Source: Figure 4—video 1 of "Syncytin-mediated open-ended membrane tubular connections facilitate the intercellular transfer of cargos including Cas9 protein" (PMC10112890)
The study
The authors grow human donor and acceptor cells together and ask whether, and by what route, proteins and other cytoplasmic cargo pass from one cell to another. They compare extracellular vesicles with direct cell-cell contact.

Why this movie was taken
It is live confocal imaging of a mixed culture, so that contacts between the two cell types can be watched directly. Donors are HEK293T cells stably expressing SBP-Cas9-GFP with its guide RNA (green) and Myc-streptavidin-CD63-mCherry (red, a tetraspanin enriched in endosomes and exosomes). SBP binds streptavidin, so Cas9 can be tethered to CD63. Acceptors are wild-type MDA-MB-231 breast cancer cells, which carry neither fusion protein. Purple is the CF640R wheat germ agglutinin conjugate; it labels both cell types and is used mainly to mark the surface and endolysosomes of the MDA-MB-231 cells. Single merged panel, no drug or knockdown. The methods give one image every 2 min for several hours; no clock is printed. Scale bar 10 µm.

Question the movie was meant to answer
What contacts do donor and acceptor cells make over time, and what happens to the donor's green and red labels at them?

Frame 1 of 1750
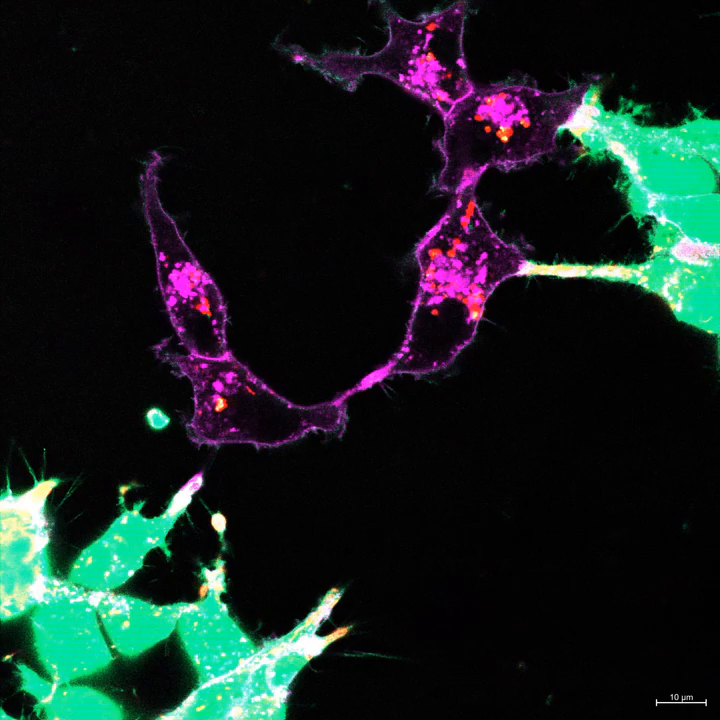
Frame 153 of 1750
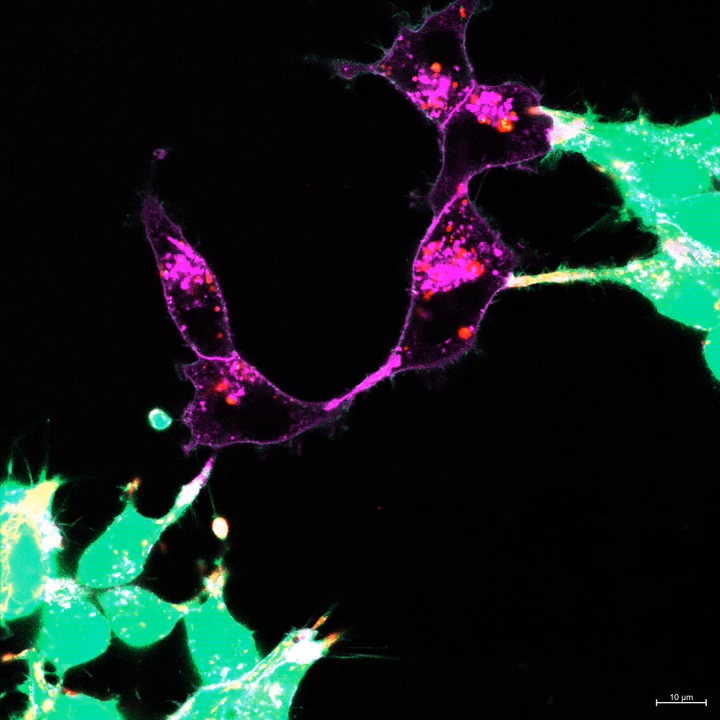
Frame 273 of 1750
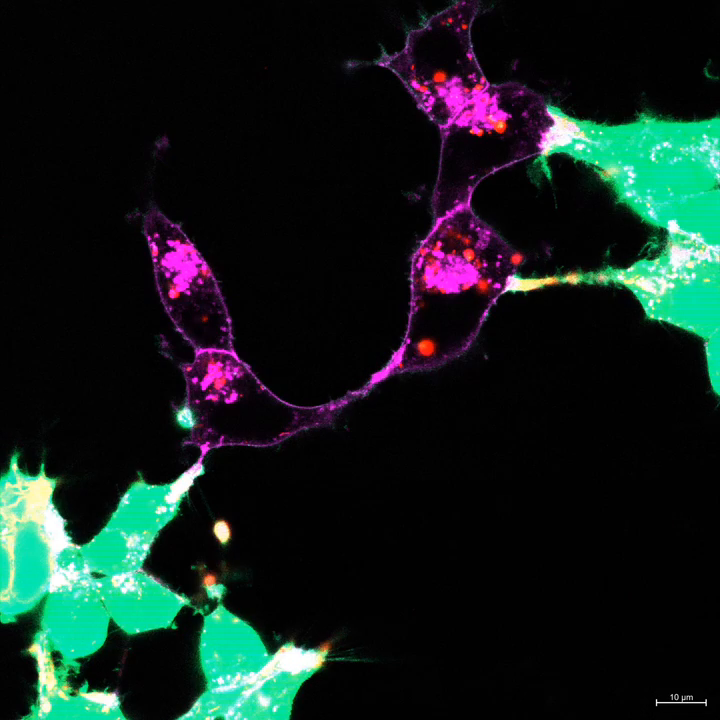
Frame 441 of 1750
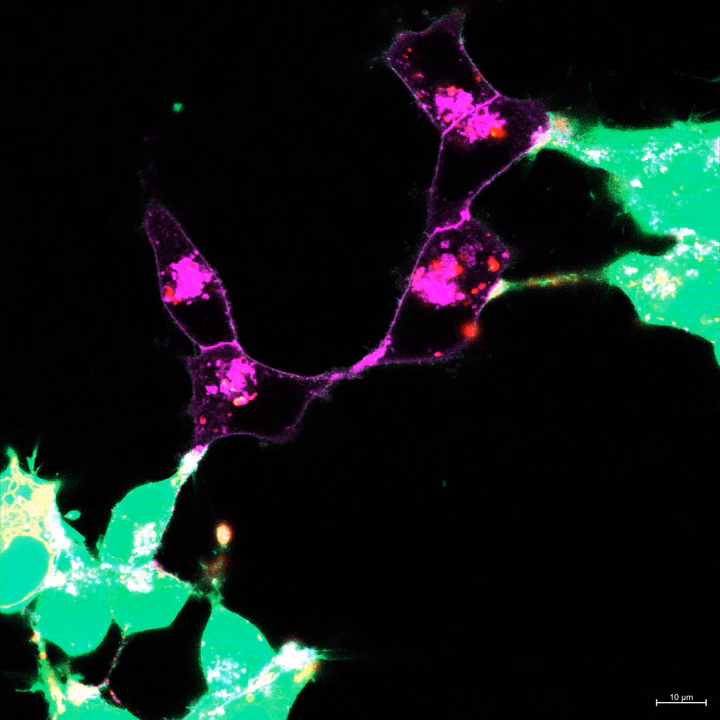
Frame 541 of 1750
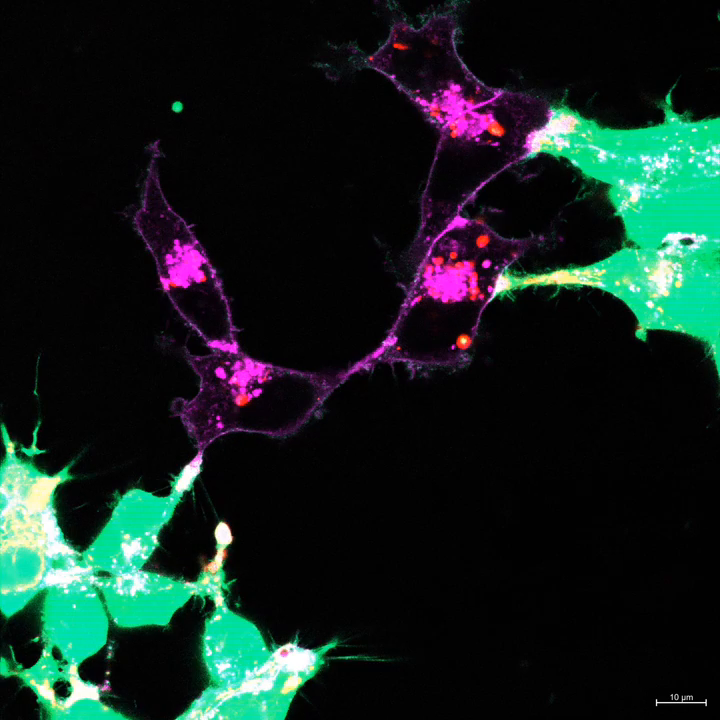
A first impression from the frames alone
A captured donor body keeps its Cas9-GFP core for hours and never becomes visibly WGA-positive. Frames: the body, about 2.5-3.5 µm across, has a CD63-mCherry rim and an intermittent Cas9-GFP core from the start to 1741. It stays WGA-poor even while lying against WGA-rich endolysosomes. By contrast, the donor fragment docked on the lowest acceptor (1-299) has a clear WGA rim. Knowledge: a surface fragment engulfed after WGA labelling should carry WGA inward, and a mature lysosome should quench and degrade GFP. Inference: the body entered before labelling, or is not a simple surface fragment, and it is poorly acidified or isolated from the lysosomal pathway. Such a compartment could hold intact Cas9 for hours without releasing it.

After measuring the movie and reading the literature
A swallowed donor body stays green for hours
In one cancer cell, one 3 µm body taken from a neighbouring cell kept a green Cas9-GFP core for nearly six hours without gaining bright surface dye, while red tubules left it; its acidity and how it got in were not measured.

The first reader proposed that a captured donor body is isolated from the lysosomal pathway. The tests for that (pH, LAMP1, LC3, z or EM, raw channels, time of WGA addition) cannot be run here, so that part is untested. What follows is one body in one cell.

The body is real and long-lived. It is about 2.9 µm across and was linked at 175 of 175 distinct time points, about 5.8 hours. A rival red body was nearby at only 7 of 175, although two of these adjoin large jumps. A green core is visible at 85 of 175 time points, including the first and the last; the gaps follow focus (rho 0.61). Against full preservation, in-focus green falls from 0.93 in the first quarter to 0.68 in the last, with a dip to 0.28.

WGA is low: rim median -0.03, without a clear rise. A synthetic rim as bright as plasma membrane would have moved that value to about 0.2, so such a rim is excluded on average. A faint rim is not, and single frames have little power. 'Never becomes WGA-positive' is therefore too strong.

Three other parts of the first reading fail. The mCherry rim is clipping. The docked fragment is not a sound WGA-positive control, because its unmixed WGA is no higher in rim than core. And the body is not inert: red tubules leave it at 1012-1081 and 1681-1702, and WGA puncta touch it.

Both labels come from donors, since wild-type acceptors show neither. The most likely explanation is donor material in an acceptor phagosome or late-endocytic compartment that is not acidic enough to quench all GFP. GFP is normally lost in acidic lysosomes while mCherry survives, and neutral late compartments and tubulating endolysosomes are known. A core protected by an inner membrane or aggregate is the main rival and cannot be separated. Delivery of a whole endosome through a tube would also fit low WGA, but entry was not filmed.

No clear example was found in 2 other time-lapse movies: of 33 automatic hits inspected, 29 were donor tubes or protrusions and about 4 ambiguous. Smaller yellow-cored bodies occur in other acceptors of this movie, but they were not followed.

The paper shows this movie for transfer into another acceptor; I found no account of this body or of the later fate of captured material. It is a well-tracked single case of a known kind. The modest lesson is that Cas9-GFP seen inside an acceptor need not have been delivered to its cytoplasm.

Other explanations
1. Core protected by an inner donor membrane, or dense Cas9-GFP aggregate, inside an ordinary acidic compartment: 25%. For: compact core inside a wider red fill, kept about 6 h. Against: nothing decisive; needs EM and pH.
2. Donor multivesicular body delivered whole through an open tube, so not exposed to outside WGA: 10%. For: paper reports such transfer and a donor bridge touches this cell. Against: no entry filmed; large size; the paper's transferred punctum looks white/WGA-bearing.
3. Artefact or identity mix (several bodies, particle above or below the cell): 7%. For: jumps to 7.8 µm, single plane, saturation, rival bodies at 331 and 562. Against: linked at 175/175, rivals at only 7/175, gaps in green explained by focus.
4. A WGA rim hidden by display and compression: 3% for plasma-membrane strength, excluded on average by the injection test; a rim of 0.1-0.2 remains open and is not counted as refuted.

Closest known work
Nearest: PMC5026700 (opened, passages). Same: late-endocytic compartments include neutral, hydrolase-inactive members, kiss, and bud tubules that break off. Differs: fluid markers in NRK cells, no donor-cell body. Left as new: a single donor Cas9-GFP/CD63-mCherry body followed about 5.8 h with GFP core, low WGA and red tubules.
PMC11864615 (opened): GFP quenched in lysosomes, mCherry/RFP survives; same logic, other cargo.
PMC7994380 (opened, passages): donor GFP-Hsp70 EV cargo in Rab5 and LAMP1 compartments of acceptors, so visible donor GFP in endo/lysosomes is known; differs: small EVs, fixed at 1 h.
PMC11581207 (opened, passages): engulfed C. elegans polar bodies, cargo dispersing after inner-membrane breakdown and cleared about 86 min after uptake; differs: organism and faster clearance.
PMC6695441 (opened, a check returned only references; abstract): non-professional phagocytosis is general.
PMC11967428 (abstract only): breast cancer cells take T-cell proteins by trogocytosis.
PMC10112890 (opened): source; transfer, not this fate.

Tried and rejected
Greedy tracking (lost body after 301). Green intermittence as on/off or leakage: follows focus. Detached green dots as Cas9 escape: dot central again later. mCherry rim: clipping. Docked fragment as WGA-positive control: unmixed rim not above core. Following that fragment after uptake: by 313 it has left view, red/yellow bodies lie nearby, but continuity is not demonstrable and similar bodies were there at frame 1. Automatic hits in the knockdown and HEK movies as repeats: on inspection tubes or protrusions, 4 ambiguous. The fall in GFP-positive WGA-poor bodies in the main movie (2.73 to 0.36 per time point) as digestion of the others: not usable as proof, because spreading WGA hides bodies and hits there were not hand-checked. Per-pixel vesicle counts: saturated plateaus inflate maxima.

